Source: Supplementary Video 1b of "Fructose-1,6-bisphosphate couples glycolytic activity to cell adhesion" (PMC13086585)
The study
The authors use siRNA knockdown in cultured human cells to look for genes that regulate focal adhesions, the structures that attach a cell to the matrix beneath it, and test whether enzymes of glycolysis (sugar breakdown) play a part.

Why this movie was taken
To follow focal adhesions over time in living cells. It shows human U-2 OS sarcoma cells stably expressing eGFP–paxillin, a focal adhesion marker, and treated with siRNA against the glycolytic enzyme phosphofructokinase (siPFK). Video 1a is the matching control siRNA movie. Cells were seeded on Geltrex-coated glass 4 h before the experiment and imaged by TIRF microscopy, which lights only the layer next to the glass, at 37 °C. Single panel, one channel, shown with inverted grey: darker means more eGFP–paxillin signal. One frame every 2 min for 4 h; the printed clock runs from 0 to 240 min. A scale bar is drawn, but its length is not printed or given in the caption.

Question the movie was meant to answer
How do paxillin-marked adhesions behave over 4 h in cells treated with PFK siRNA?

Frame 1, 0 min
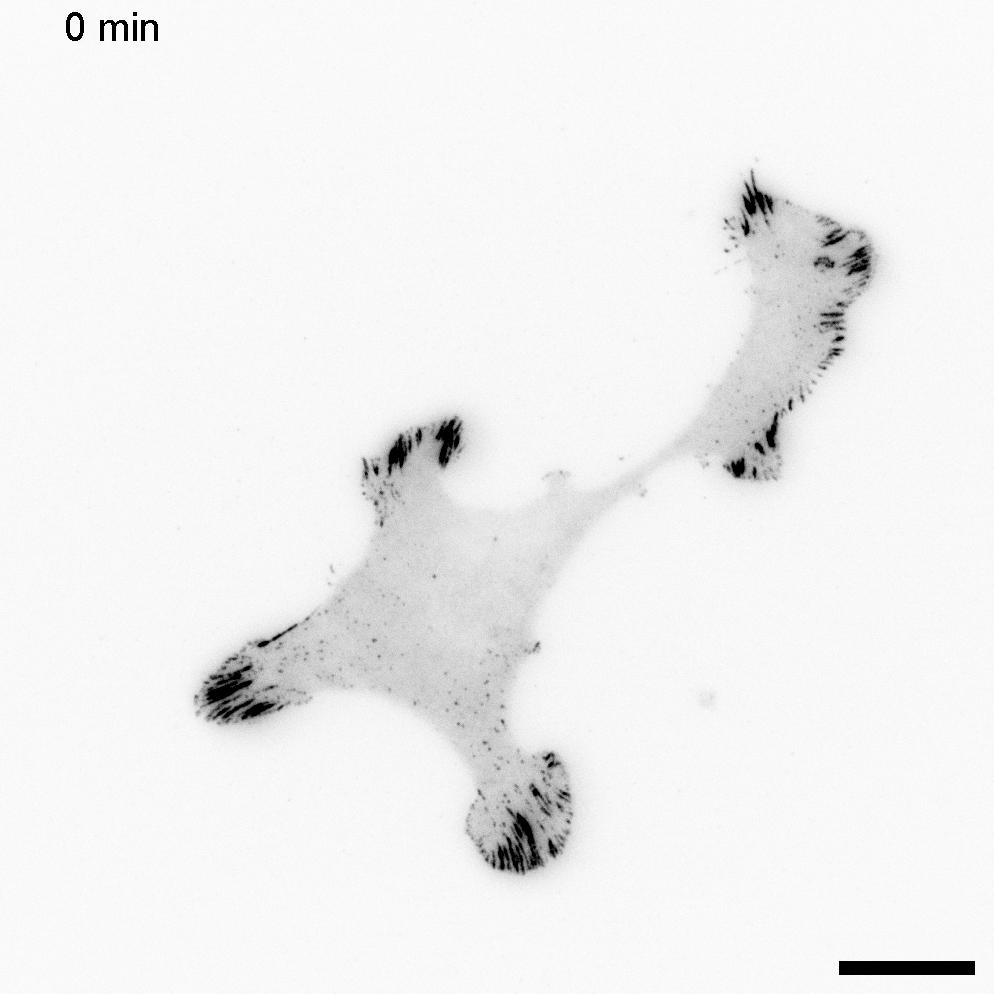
Focal adhesions are holding this U-2 OS cell to the matrix at a few separate sites, with the cell body stretched between them. In these structures, integrins grip the Geltrex outside, while talin, vinculin, paxillin and other proteins link them to actin inside. From other work, small adhesions form behind an advancing edge; some disassemble within minutes, while others grow and elongate as myosin II pulls on attached actin bundles. Adhesions must also disassemble for the cell to move. The experiment asks whether lowering PFK, which catalyses a committed step of glycolysis, alters this cycle, through ATP supply or some other role of the enzyme. One movie cannot separate these, and the effect must be judged against control movie 1a.

At the start, eGFP–paxillin is concentrated in dense, elongated plaques at the ends of the lobes, mostly aligned along each lobe's axis, as expected for mature adhesions under tension. Finer adhesions line the broad outer edge of the far lobe; a single frame cannot show whether that margin is advancing or merely being held. Under the body there are only scattered puncta and a diffuse, probably cytosolic pool. The smooth inward-curving edges between anchors suggest contractile tension. A thin stalk joins the far lobe to the body; it is probably one stretched cell, though two connected cells cannot be excluded.

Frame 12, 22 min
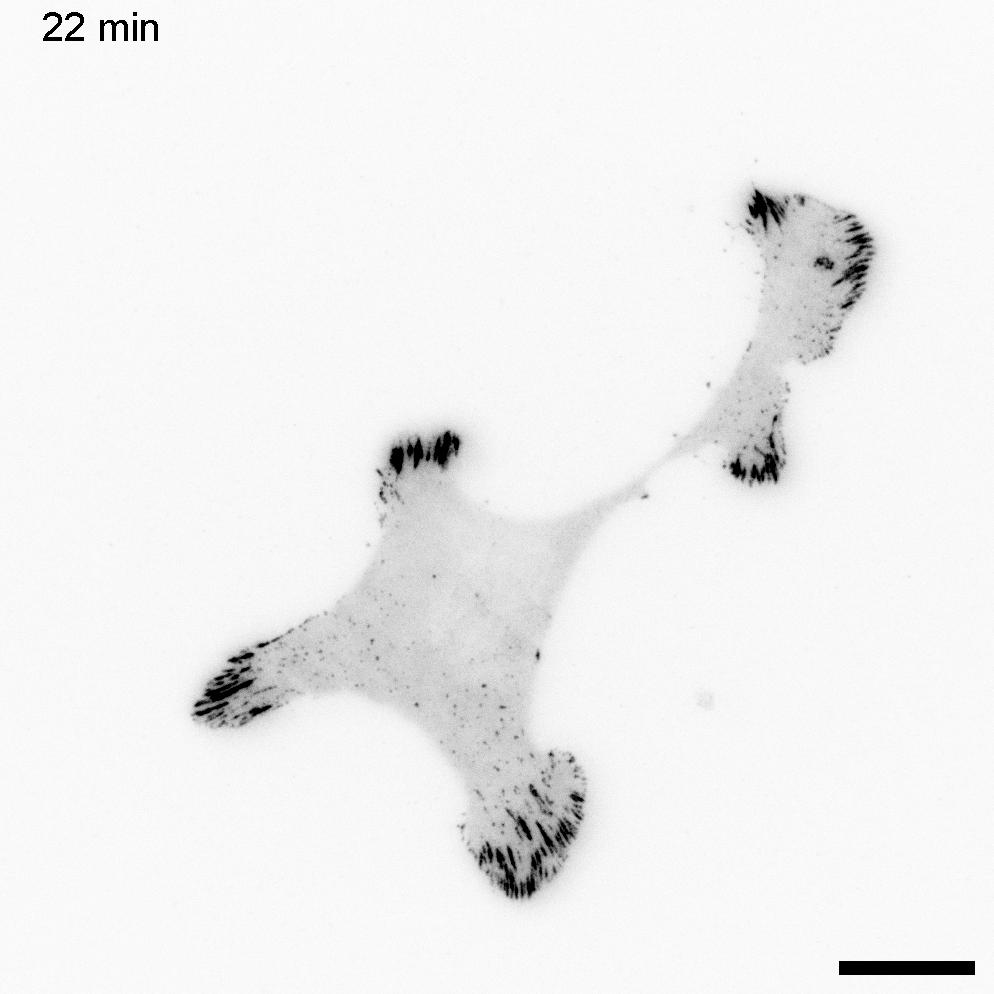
The cell is remodelling its anchors locally, so after PFK siRNA adhesions can still form and disassemble within minutes. The lower lobe advances outward: finer adhesions appear along its new front, while the dense central plaque seen at the start gives way to separate streaks, some now well behind the edge. This fits actin-driven protrusion with new adhesions forming at the front and older ones turning over.

The far lobe does the opposite along the middle of its outer margin. Its row of fine adhesions thins by about 8 min, and the edge is notched by 12 min and cut deeper by 22 min, leaving two anchored ends. Probably those weaker adhesions lost the balance against contractile tension.

The upper lobe loses adhesions on its outer flank and keeps a compact row of thick plaques, whereas the left lobe barely moves. Whether these rates differ from normal needs movie 1a.

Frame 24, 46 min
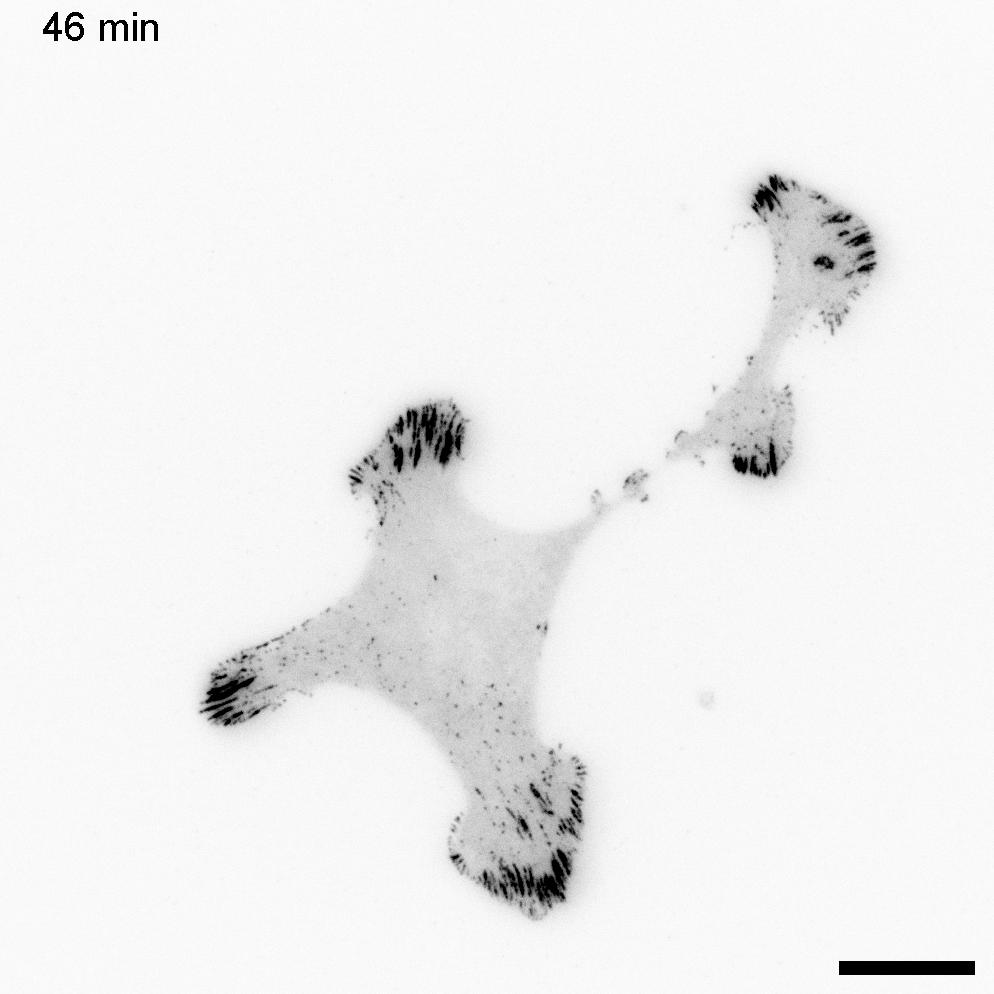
The upper lobe has switched from holding to protruding, and its new adhesions mature quickly. A thin margin pushes past the old row of plaques from about 26 min, with fine adhesions filling it by 34 min. By 46 min many have thickened and elongated along the lobe's axis, while much of the older row persists behind them. This fits actin-driven protrusion followed by growth under myosin tension, so PFK siRNA has not blocked adhesion assembly or maturation here. The flank that had lost adhesions also protrudes, spreading a fan from 30 to 36 min that gains radial adhesions; it does not hold, and by 46 min it has drawn back to a point around its last few thick adhesions.

The stalk thins, and its signal is interrupted by 30 min. Small paxillin-rich patches then enlarge along its path, probably where membrane spreads on the matrix. Neither end recoils far, so a tether may remain above the TIRF layer; severing is not proven.

The far lobe's waist narrows further between its anchors. The lower lobe widens at its flank and packs adhesions along its front, whereas the left lobe's tip retracts slightly.

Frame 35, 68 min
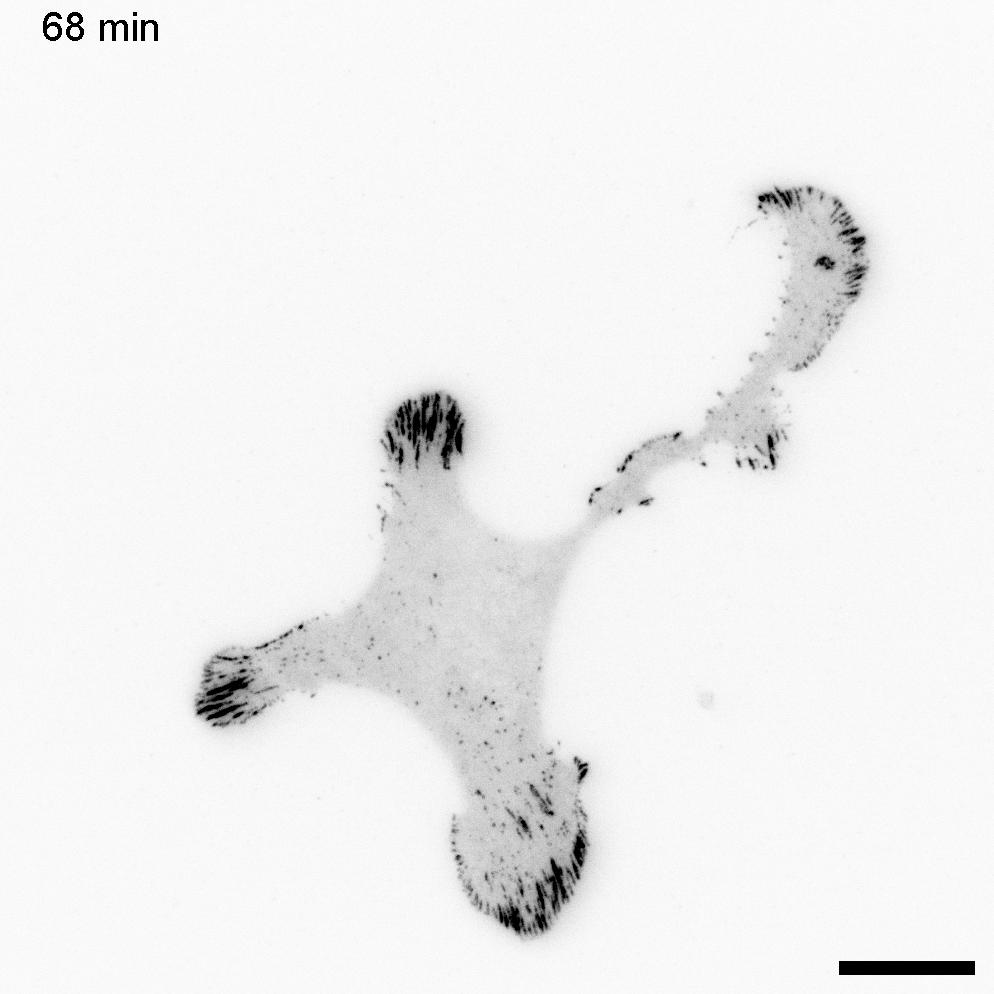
The cell re-anchors its stalk while trading adhesions between lobes. The paxillin-rich patches spread and join into a continuous band by about 60 min, with adhesions strengthening along its edges. This favours my earlier idea that a tether persisted above the TIRF layer, and makes complete severing unlikely.

The far lobe's anchor nearest the stalk weakens: its dense plaque thins to a few streaks and the edge draws in. Beyond the waist, the outer margin spreads back toward this anchor and gains fine, radial adhesions, so the earlier retraction there is partly reversed. At the far tip, thin trailing strands, probably retraction fibres, mark where the inner edge withdrew.

The upper lobe's flank protrusion fails by about 60 min and most of its adhesions disappear, whereas the cap keeps long, parallel plaques. Young adhesions thus have divergent fates.

The lower lobe repeats its cycle: a thin margin advances by 54 min, then fills with adhesions that thicken by 68 min. Some streaks behind it stay in place, as matrix-bound adhesions should. The left lobe changes little.

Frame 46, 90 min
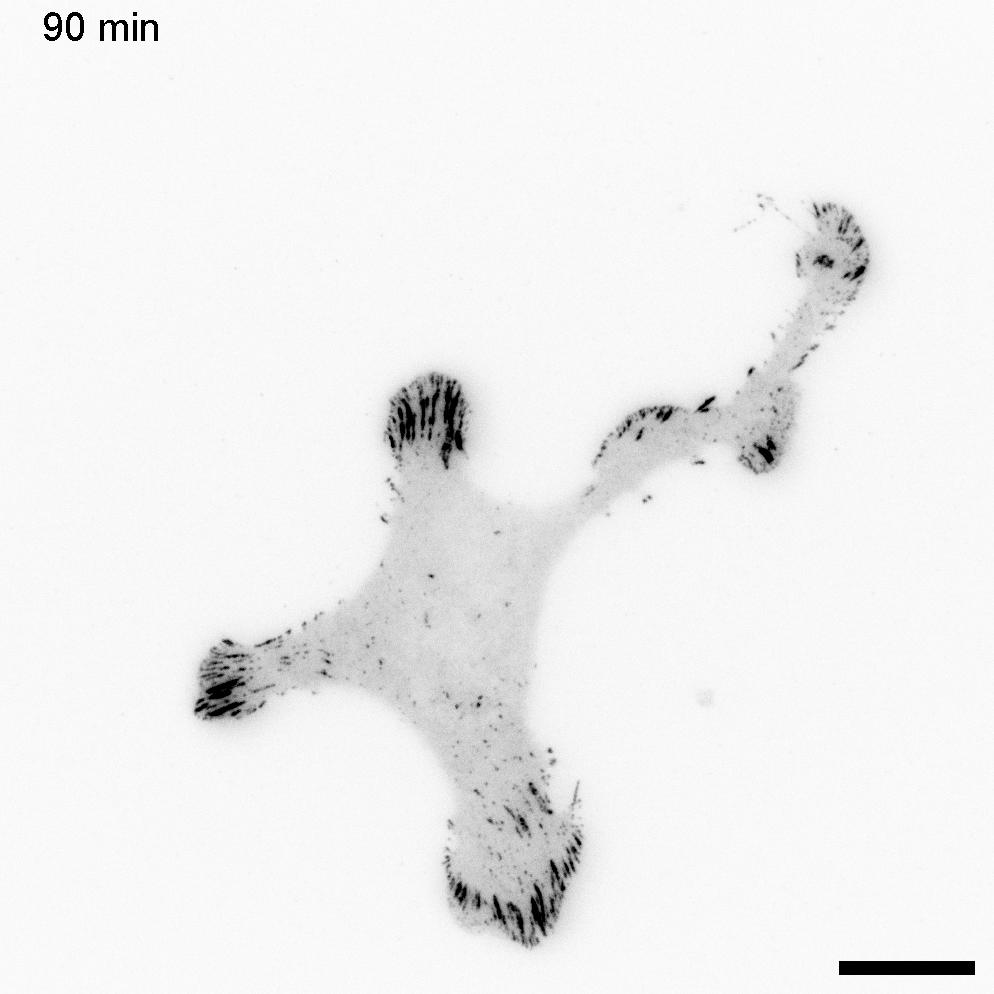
The far lobe is losing its grip and collapsing toward its outer tip, while the region that was the stalk becomes a stronger anchor. Adhesions at the lobe's inner tip disassemble or detach from about 72 min, leaving paxillin-dotted strands, probably retraction fibres. The margin regained near the waist then fails: its adhesions thin after about 82 min, and by 90 min the lobe is a small pad on a narrow neck. Contraction probably outpulled the weakening adhesions; TIRF alone cannot separate detachment of the body from full retraction. The ring-like patch inside stays in place throughout.

Along the stalk, the convex edge spreads and its small adhesions thicken into plaques. The neighbouring anchor, which I saw weakening, gathers its streaks into a compact cluster and re-spreads by 90 min.

The upper lobe starts another thin protrusion beyond its plaques from about 86 min. The lower lobe loses its flank anchor yet protrudes past thickened frontal adhesions, whereas streaks farther back persist for all 22 min.

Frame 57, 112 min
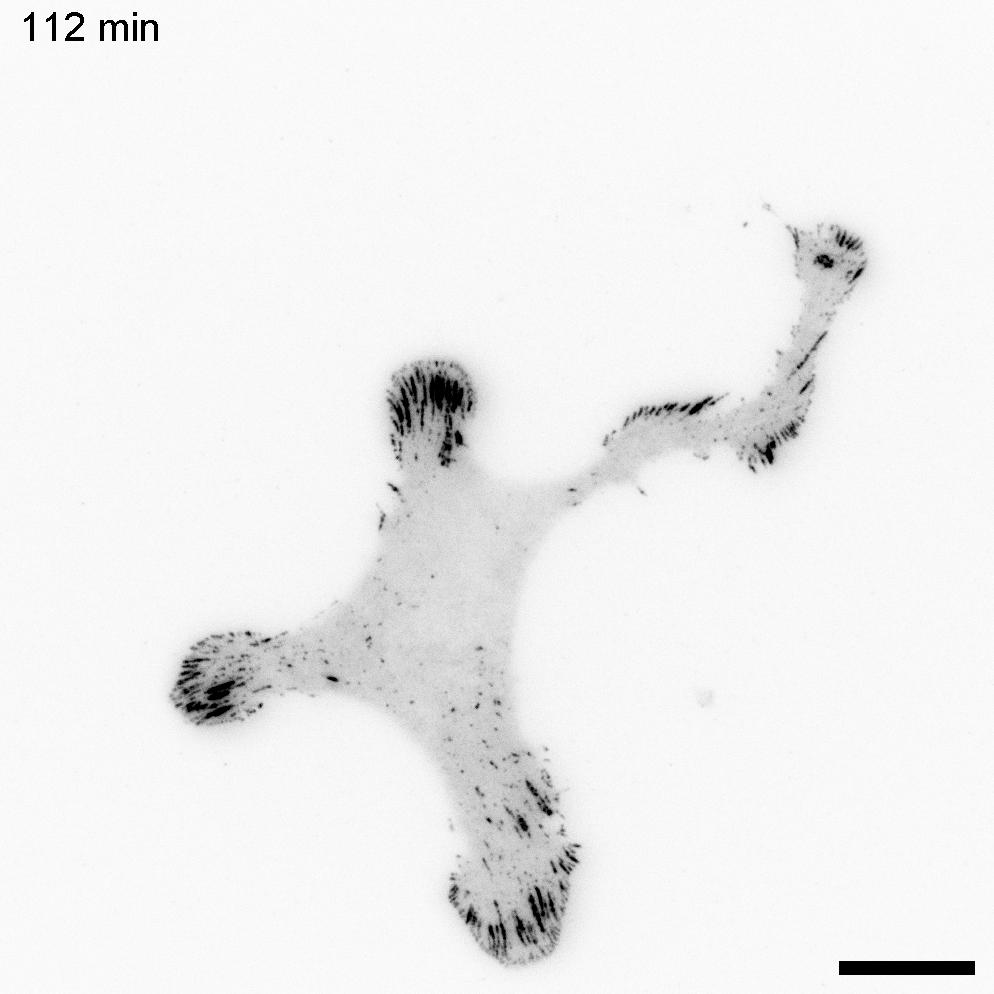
The left lobe, quiet until now, has switched to protrusion. From about 96 min its tip spreads into a rounded fan that fine adhesions quickly fill. By 112 min many of these have lengthened, pointing toward the lobe's neck, while the dense older plaques persist behind the new edge. This again fits actin-driven spreading followed by growth under tension. At the lobe's base, one adhesion on the concave edge also thickens, probably under load from contractile actin along that edge.

The upper lobe keeps creeping outward and moves its grip with it. The fine adhesions at its edge at 90 min thicken into a dense cap by about 102–108 min, several long streaks behind them thin, and one old plaque stays at the lobe's base; by 112 min a fresh margin with fine adhesions lies ahead of the cap. The lower lobe loses ground along its flank, but its front extends past retained adhesions.

The far tip keeps shrinking as its outer cap draws back past its adhesions, leaving some as thin strands. Its neighbouring anchor instead builds a row of adhesions along its outer edge, and the stalk's convex edge straightens between oblique plaques, suggesting that tension is being redistributed among these anchors. Adhesion remodelling therefore continues after PFK siRNA, but its rate still needs comparison with movie 1a.

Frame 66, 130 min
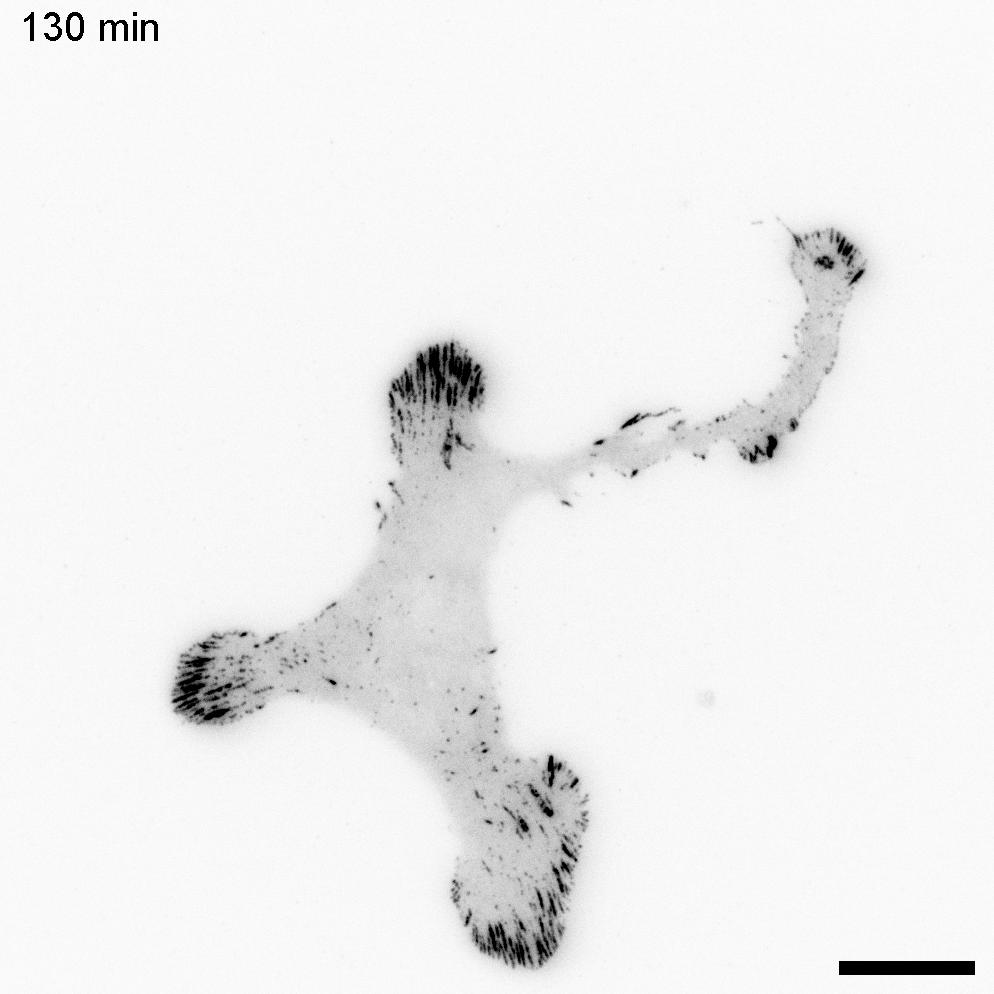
The cell is weakening its stalk while reinforcing its other three anchors. The stalk's convex-edge plaques, which looked like a strengthening anchor, prove temporary: the row shortens from about 118 min, and by 130 min a few plaques remain as the membrane draws back around them. The stalk thins as the body's concave edge recedes, and disassembly and contractile pull probably both contribute. Farther out, the oblique plaques between the neighbouring anchor and far tip also vanish, yet the membrane there does not narrow; by 130 min it forms an even band edged only with fine puncta, so it stays spread with little paxillin-marked grip. The neighbouring anchor shrinks to a compact cluster, then bulges slightly outward again; the far tip holds.

The upper lobe advances by 116–118 min and fills its new margin with long parallel adhesions. The lower lobe recovers its flank: fine adhesions appear there by 118 min, one thickens sharply by 124 min, and new ones close the notch toward the front, while older streaks persist inside. The left lobe stops advancing; its front adhesions thicken as the older plaques behind them thin, consistent with a fan maturing under tension.

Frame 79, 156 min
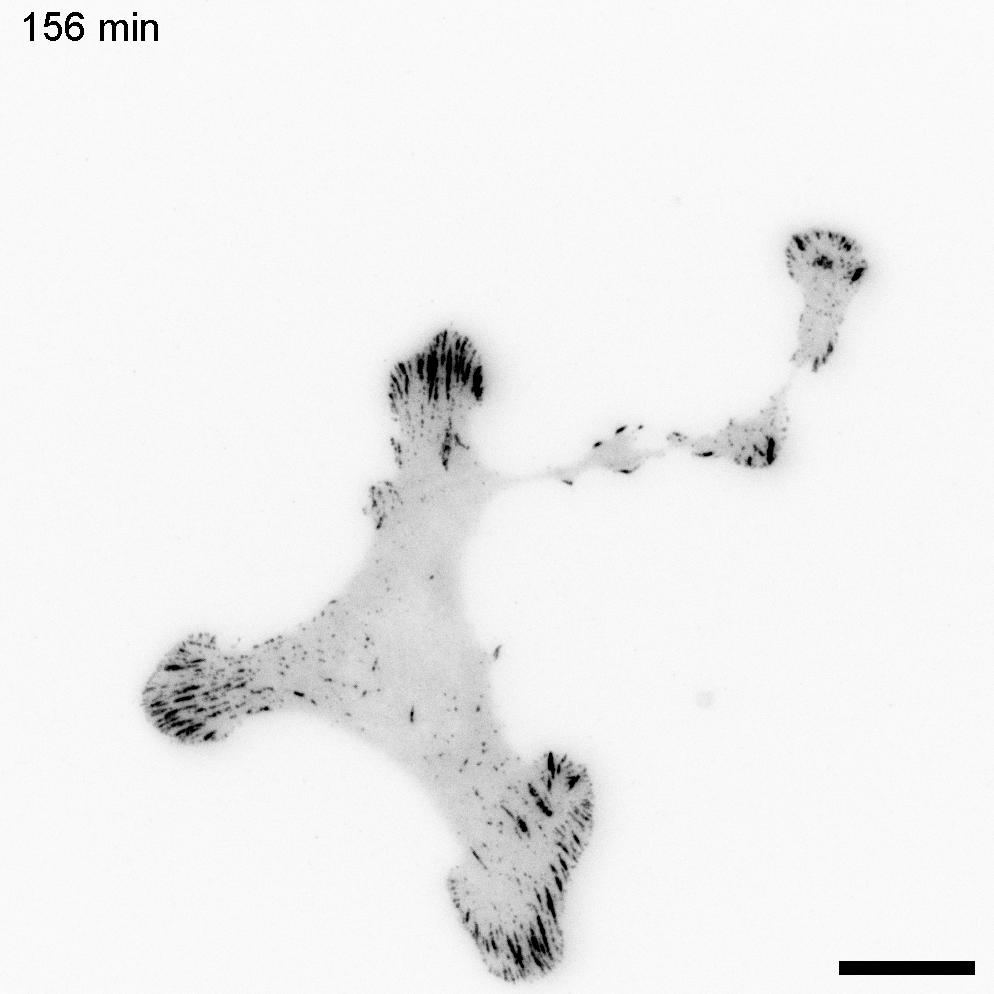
The cell's link to the far lobe is thinning into beads, while the body's three main anchors keep renewing. The neck beyond the neighbouring anchor narrows from about 138 min and is a faint thread by 156 min; the stalk nearer the body also thins, leaving paxillin-rich islands between. Contraction against the adhesions that still hold probably draws out the weakly attached stretches. Membrane may persist above the TIRF layer, so severing is unproven. The far tip now re-spreads, lining its cap with radial adhesions, and by 152 min thickens adhesions at its neck end, perhaps where the thread pulls.

The left lobe resumes protruding from about 134 min, when a thin margin appears around its tip and lower flank; its dense front row then opens into long parallel streaks, with fine adhesions ahead by 156 min. The upper and lower fronts also edge forward past retained plaques. A small bud with fine adhesions forms on the upper flank by 134 min but barely grows. Along the concave edge, the body recedes past one adhesion, which stays in place on the matrix, so the edge can withdraw without that adhesion disassembling first.

